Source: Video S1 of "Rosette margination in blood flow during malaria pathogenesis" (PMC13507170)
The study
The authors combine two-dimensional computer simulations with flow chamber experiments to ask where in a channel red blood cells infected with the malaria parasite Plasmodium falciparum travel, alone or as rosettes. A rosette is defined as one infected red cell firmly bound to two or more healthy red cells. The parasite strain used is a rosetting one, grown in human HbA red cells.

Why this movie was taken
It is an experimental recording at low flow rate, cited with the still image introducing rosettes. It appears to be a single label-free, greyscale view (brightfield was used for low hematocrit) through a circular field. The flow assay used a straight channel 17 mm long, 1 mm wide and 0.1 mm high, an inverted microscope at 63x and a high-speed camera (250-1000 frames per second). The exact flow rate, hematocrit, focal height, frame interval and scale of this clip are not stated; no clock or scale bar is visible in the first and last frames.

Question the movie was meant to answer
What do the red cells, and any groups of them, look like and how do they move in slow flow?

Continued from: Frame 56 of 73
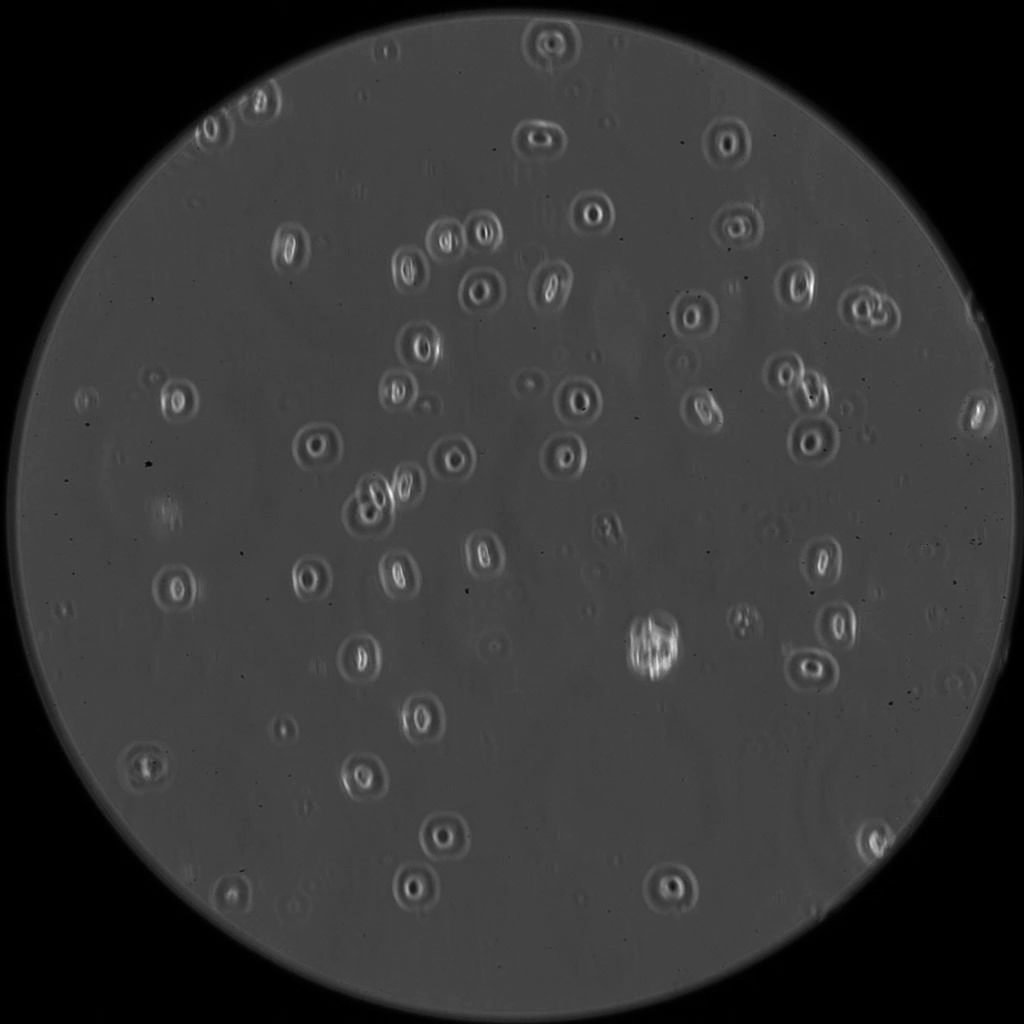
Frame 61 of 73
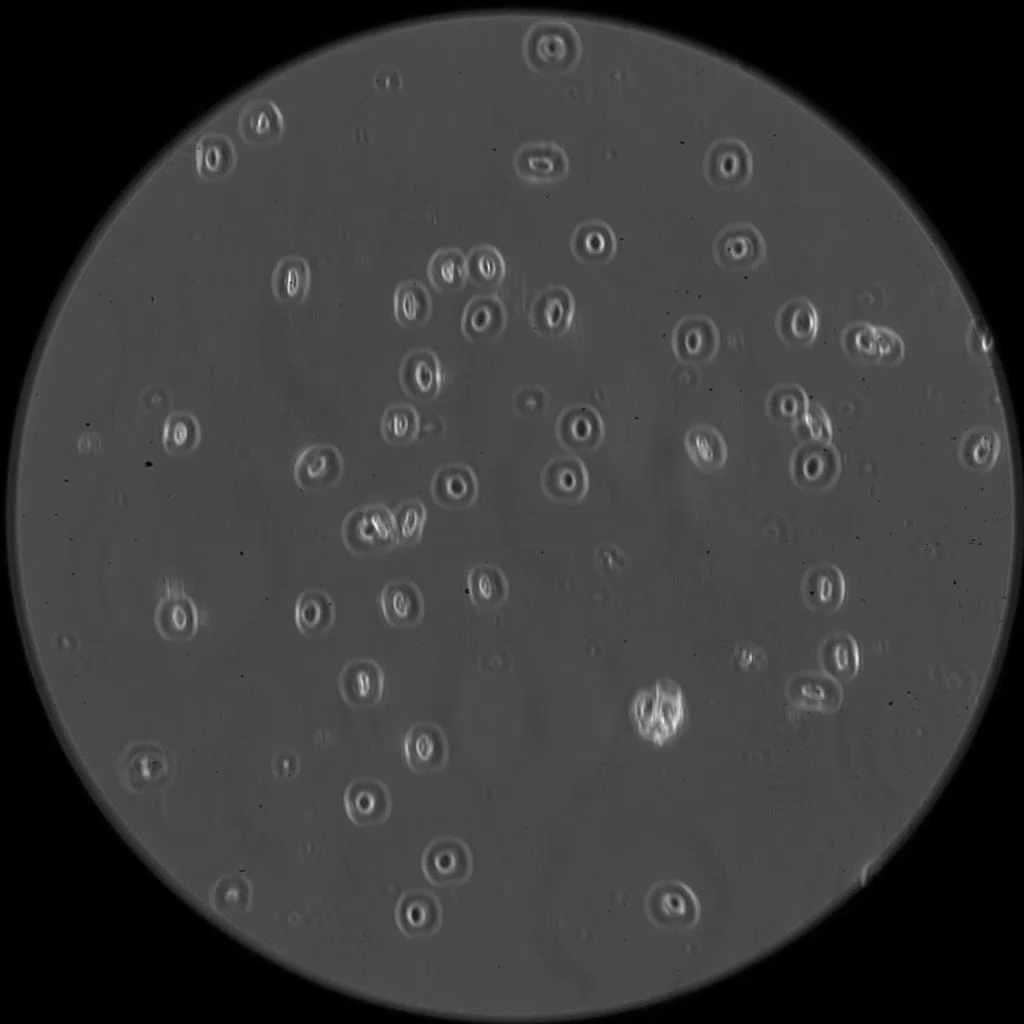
The clump keeps turning in fast fluid without losing a cell. Its streaked mass resolves into two main rounded lobes flanking a bright seam, with smaller folds downstream. This is how several deformable red cells pressed together would look as the mass rotates, though no lobe can be identified as the infected hub. A pale rounded margin persists upstream through much of the turn. The clump covers about two and a half times the distance of typical face-on discs.

At the far left, the smeared body outpaces the clump and reaches a slow cell, again fitting separate depths. Left of centre, the tilted cell draws almost level with the slow disc it overlaps, while the third advances about twice as far as that disc, so binding remains unlikely.

Shear flips two slow discs, one upstream and one to the right of the clump: each passes through an edge-on bar around frames 58–60 and is reopening. The right-hand disc is the one that flipped near frame 17, so it goes about 42 frames between flips, lying face-on for most of that time. Another cell near the trio tilts, and a lower-left cell opens. The far-right pair moves together, and the two blurred cells stay fixed.

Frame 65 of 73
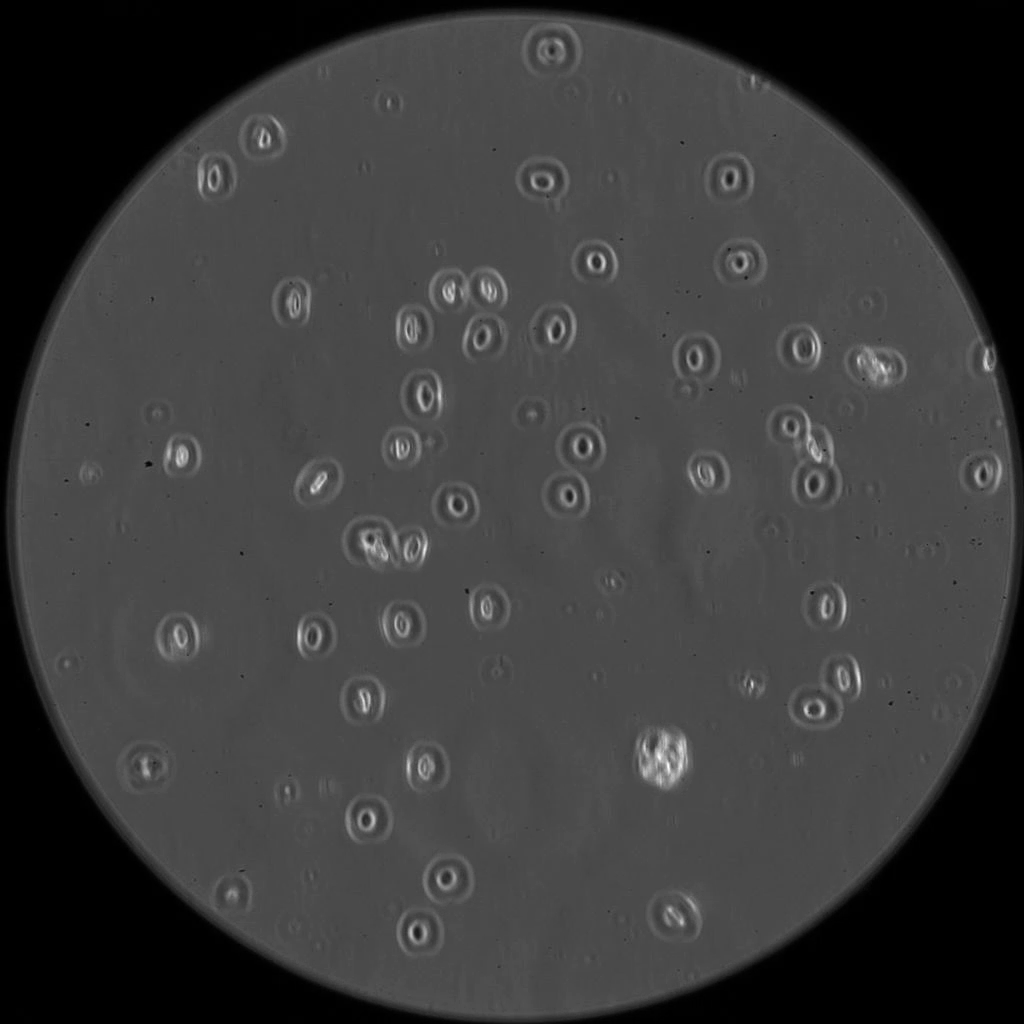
The clump keeps travelling and turning as one body in fast fluid. Its two rounded lobes and bright seam give way to a squarer face of small packed folds, as expected if a bound aggregate rotates to show another side. It still moves about two and a half times as far as face-on discs.

Shear again breaks chance groups. Left of centre, the tilted cell now leads the slow disc it overlapped, while the third cell moves about twice as far as that disc. In a chain of three right of centre, the middle tilted cell gains on the disc ahead, which argues against a firmly bound rosette. The far-right pair advances together, but its outlines merge, perhaps by turning jointly or because a faint particle overlies it.

Tumbling continues: the upstream disc and the one to the right of the clump finish reopening to face-on, one beside the trio narrows to a slit, and the disc downstream of the clump tilts. The two blurred cells stay fixed.

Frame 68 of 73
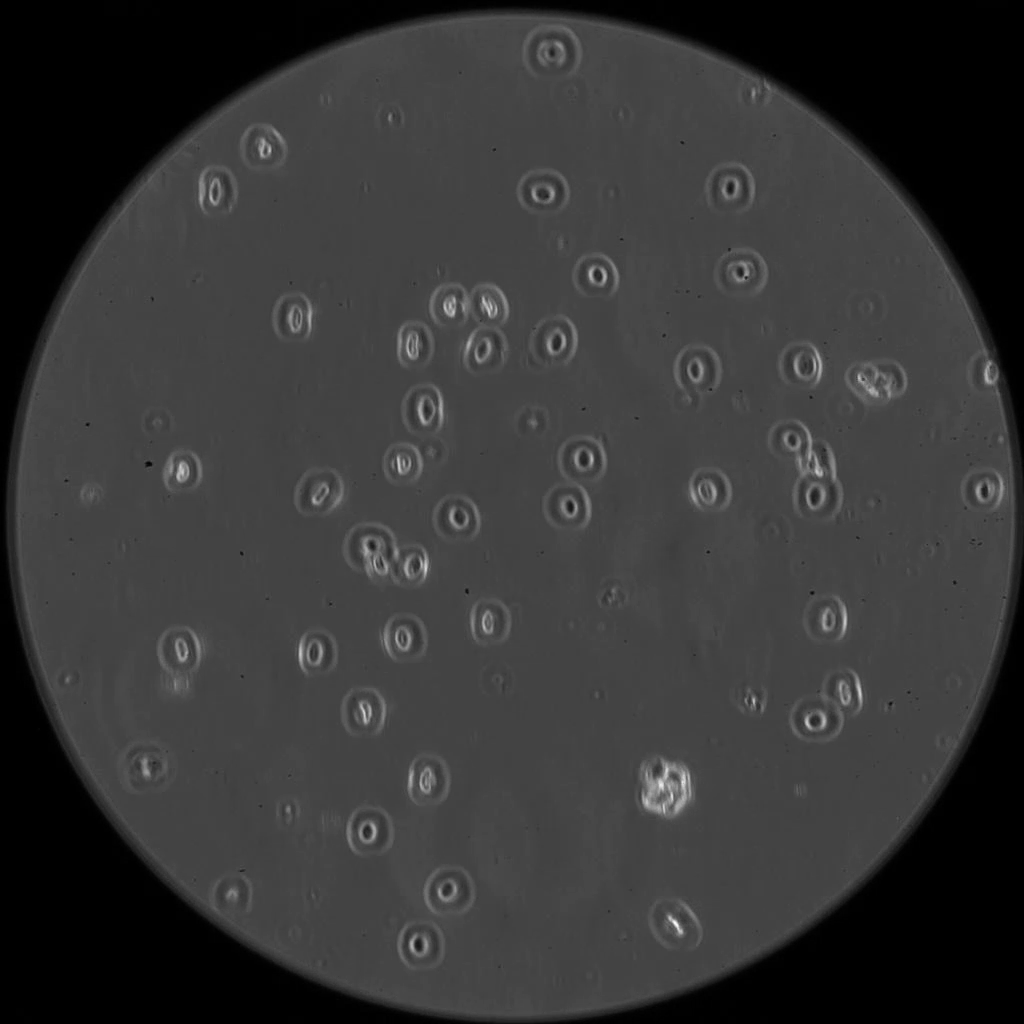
The clump keeps rolling through fast fluid with its cells held together. The small folds of its squarer face give way to a distinct rounded cell with a dark centre on the upstream side and curved lobes packed around the rest. This closely resembles the face it showed when it entered, with its dimpled cell at the upstream edge, so rotation is probably bringing that same cell back into view. It still covers about two and a half times the distance of typical face-on discs. The dark centre may be a dimple seen face-on, so it does not identify the infected cell.

Left of centre, shear is undoing the chance group: the tilted cell now emerges from the slow disc's downstream side, and the third cell moves about three times as far as that disc. At the far left, the smeared body clears its slow cell, another passing overlap.

The far-right pair's merged outlines reopen into two cells still travelling together, so binding remains possible there. The disc downstream of the clump narrows to a slit, consistent with tumbling, while the two blurred cells stay fixed.

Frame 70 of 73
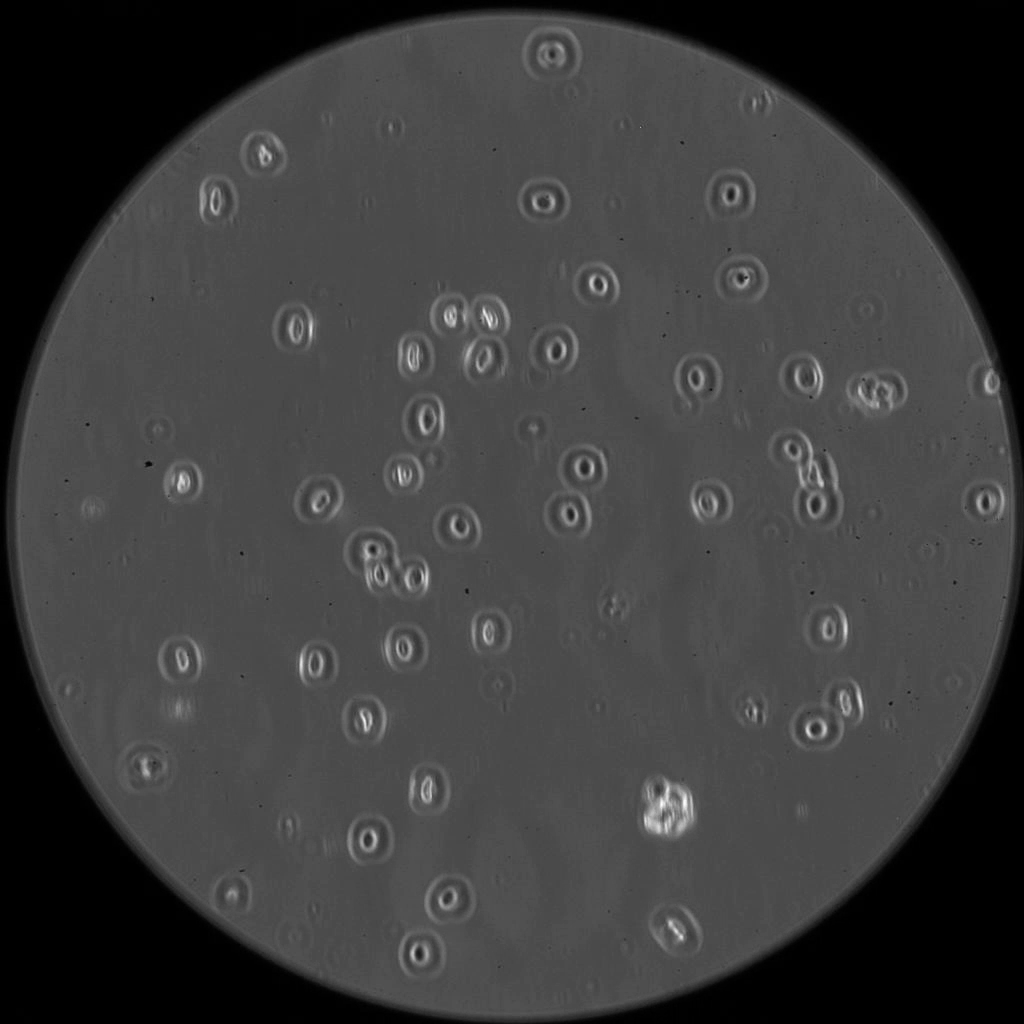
The clump keeps turning in fast fluid without shedding a cell. Its dark-centred cell stays on the upstream side, now as a small rounded lobe projecting from a mass of bright, streaked folds. Keeping the same place in the aggregate while the faces around it change is what a bound cell would do. The clump still covers about two and a half times the distance of typical face-on discs and is closing on the slit-like disc downstream, which so far keeps its own slow pace and narrow profile.

Left of centre, shear draws the tilted cell further out from the slow disc; it and the third cell both move at least twice as far as that disc, so they probably ride in faster layers. In the chain right of centre, the middle cell gains only slightly. The far-right pair advances together with its two cells clearer, still compatible with binding. The smeared body again outpaces the clump, and the two blurred cells stay fixed.

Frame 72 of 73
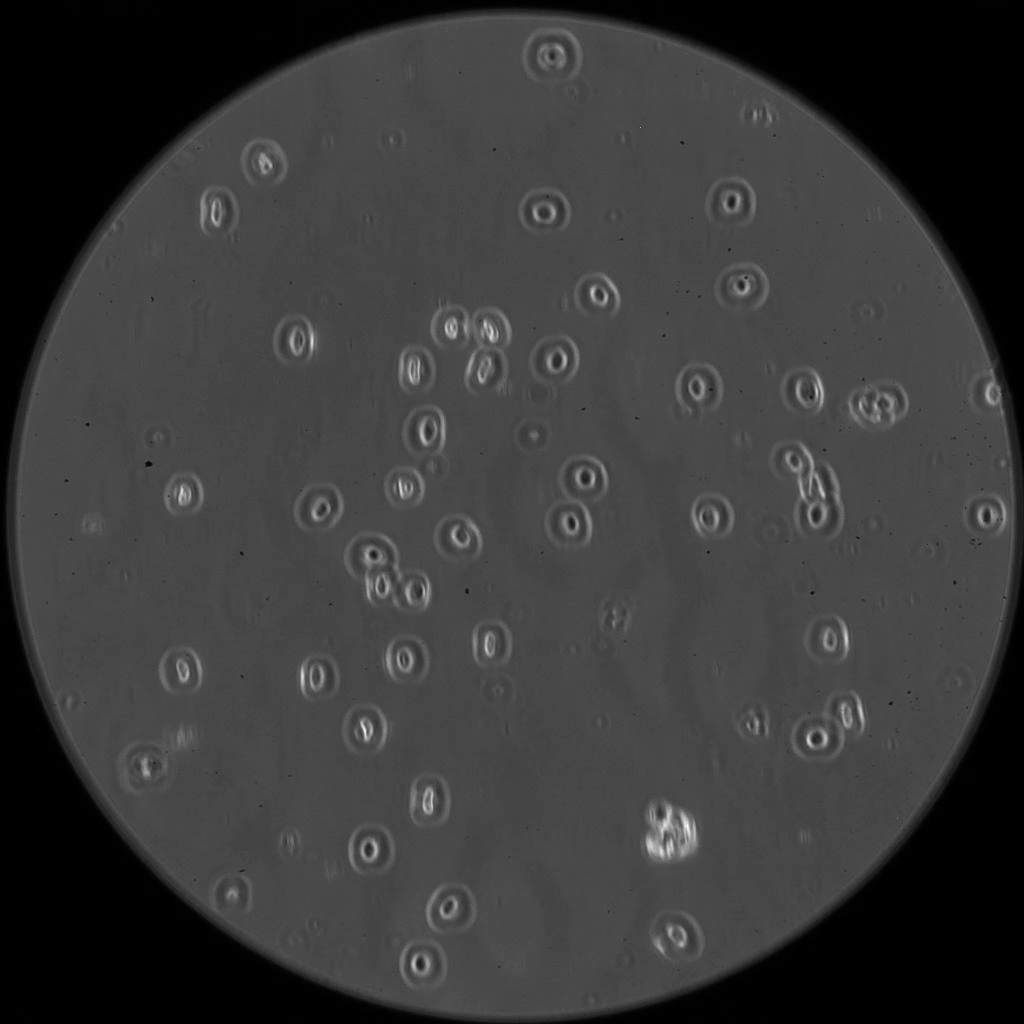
The clump has now come full circle in fast fluid. Its dark-centred cell stands out as a rounded knob on the upstream side, set off by a notch, beside the same bright folds that it showed about 67 frames earlier, soon after it entered. One whole turn has brought every visible lobe back to its place, which a loose or chance group sheared for that long could hardly do. This is the strongest evidence that the cells are firmly bound, although parasite infection remains unproven. The clump still covers about two and a half times the distance of typical face-on discs.

Directly downstream, the slit-like disc opens into a ring while moving only about a quarter as far as the clump. This fits the next phase of a tumble in slow, near-wall shear; the clump has not reached it, so contact did not turn it.

Left of centre, the tilted and third cells again travel about twice as far as the slow disc, loosening the chance trio. The chain right of centre and the far-right pair scarcely change their spacing, so binding there remains undecided. The two blurred cells stay fixed.

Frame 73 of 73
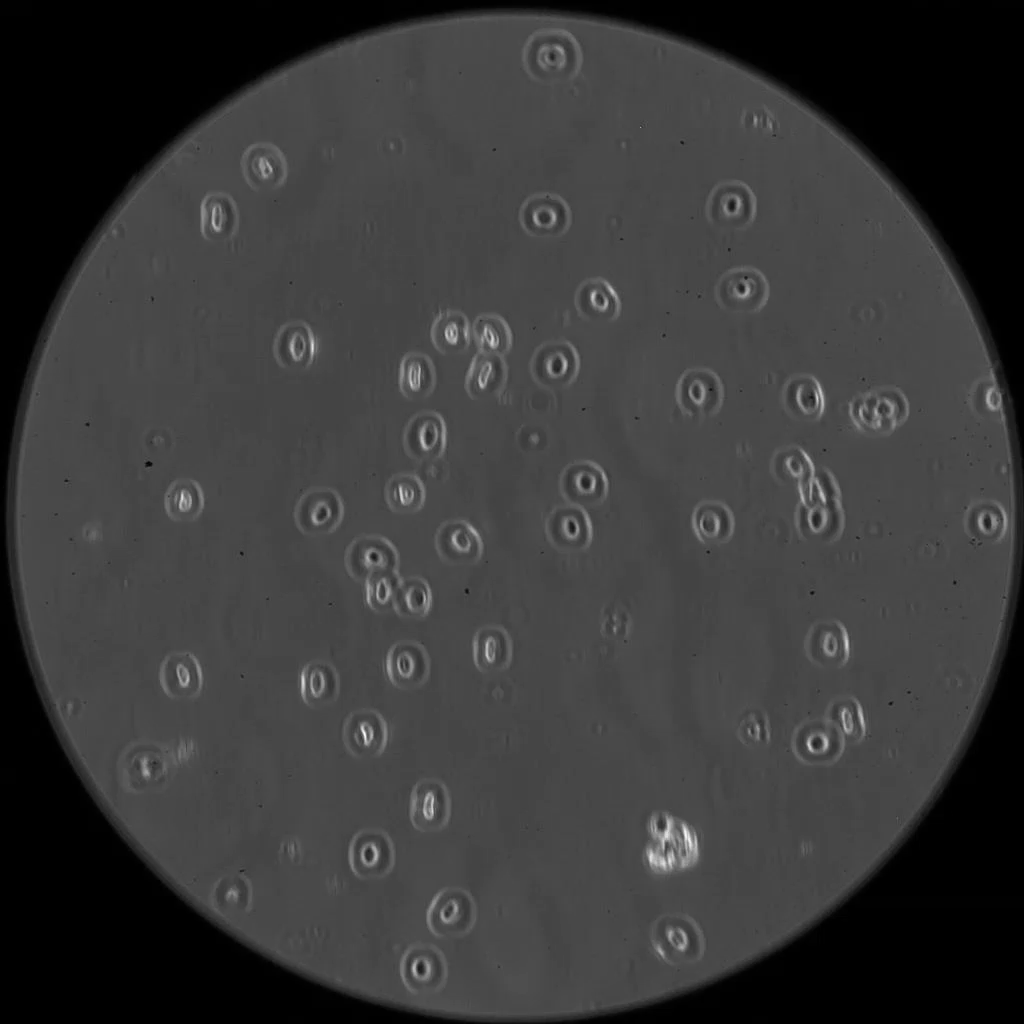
The flow carries the suspension one last short step, with no new binding, detachment or clear tumble. The clump moves as one body: its dark-centred knob advances about as far as the packed folds downstream, as expected if adhesion holds them together. It still covers about two and a half times the distance of typical face-on discs, while the smeared body goes slightly farther, again fitting a flow profile sampled at different depths. The clump is closing on the ring-like disc downstream, but the movie ends before they meet.

Left of centre, the tilted and third cells keep outrunning the slow disc. The right-hand chain and far-right pair hold their spacing, so binding there stays undecided. The two blurred cells remain fixed, probably at a wall.

Overall, the clump's return to the same face after one full turn makes it the best rosette candidate, but the movie does not identify an infected hub. Its speed probably reflects its depth, which was not measured.

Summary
Slow flow carries a dilute suspension of mostly single human red cells, sorting them by speed and testing which contacts hold. Only frame numbers give the timing. Over frames 1–73 one bright, lobed clump crosses most of the field, travelling roughly two and a half to three and a half times as far as slow face-on discs; most tilted cells fall between, and some faint particles go about twice as fast as the clump. Channel flow is slowest at the walls, so these speeds probably reflect depth. Single discs lie face-on for long spells and then flip end over end within about ten frames; one flips near frames 17 and 59.

The clump enters by frame 4 and makes one full turn, showing the same face at frames 71–73 as at frames 5–8, with no recognizable cell shed or displaced. Chance contacts behave differently: a trio left of centre gathers around frame 50 and rearranges by frame 73. A pair touching on the right at the start drifts apart from about frame 20. Two blurred bodies never move and are probably attached to a wall.

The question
Partly answered. Single red cells appear as dimpled discs or narrower tilted profiles, moving along nearly parallel paths with little obvious deformation (frames 1, 20, 40). The only convincing persistent aggregate is a compact, many-lobed mass that turns as one body and outruns the single cells (frames 4–73; compare 6 with 72). It is the best rosette candidate, but no infected hub or count of bound healthy cells can be resolved. The small far-right group stays together, but its binding is undecided. Depth and distance from the side walls were not measured, so the movie does not show where rosettes travel across the channel.

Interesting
1. The clump's turning hints at its depth. A sphere carried freely in simple shear spins at half the shear rate. The clump needs about 67 frames per turn and travels about 14 of its own widths meanwhile, which would put its centre roughly one clump width from a wall: off the wall-hugging discs, but far from mid-height. Particles moving about twice as fast agree with that. Confidence is moderate, because the clump is not a sphere and the nearby wall slows its spin; tracking in three dimensions beside beads of known height would test it.

2. Overlapping cells can imitate a rosette: the trio looks clustered in frames 50–61, yet its members change places by frame 73. Still images could therefore overcount rosettes, whereas returning to the same face after a full turn is a strict test of binding. I am fairly sure the trio is not firmly bound. Counting with and without a motion criterion, using DNA-stained parasites and a rosette-disrupting agent such as heparin, which inhibits some rosetting (PMC5332063), would test this.

3. Besides the two fixed blurred bodies, one face-on disc near the upstream edge creeps from about frame 36 at roughly a tenth of the pace of ordinary face-on discs and never flips. It may drag along the wall by adhesion or friction. In other assays infected cells roll on CD36 but stay stationary on several other receptors (PMC7066226); no coating is stated here, so infection is only a guess and confidence is low. Refocusing, parasite staining and stepwise increases in shear would distinguish adhesion from deposits.

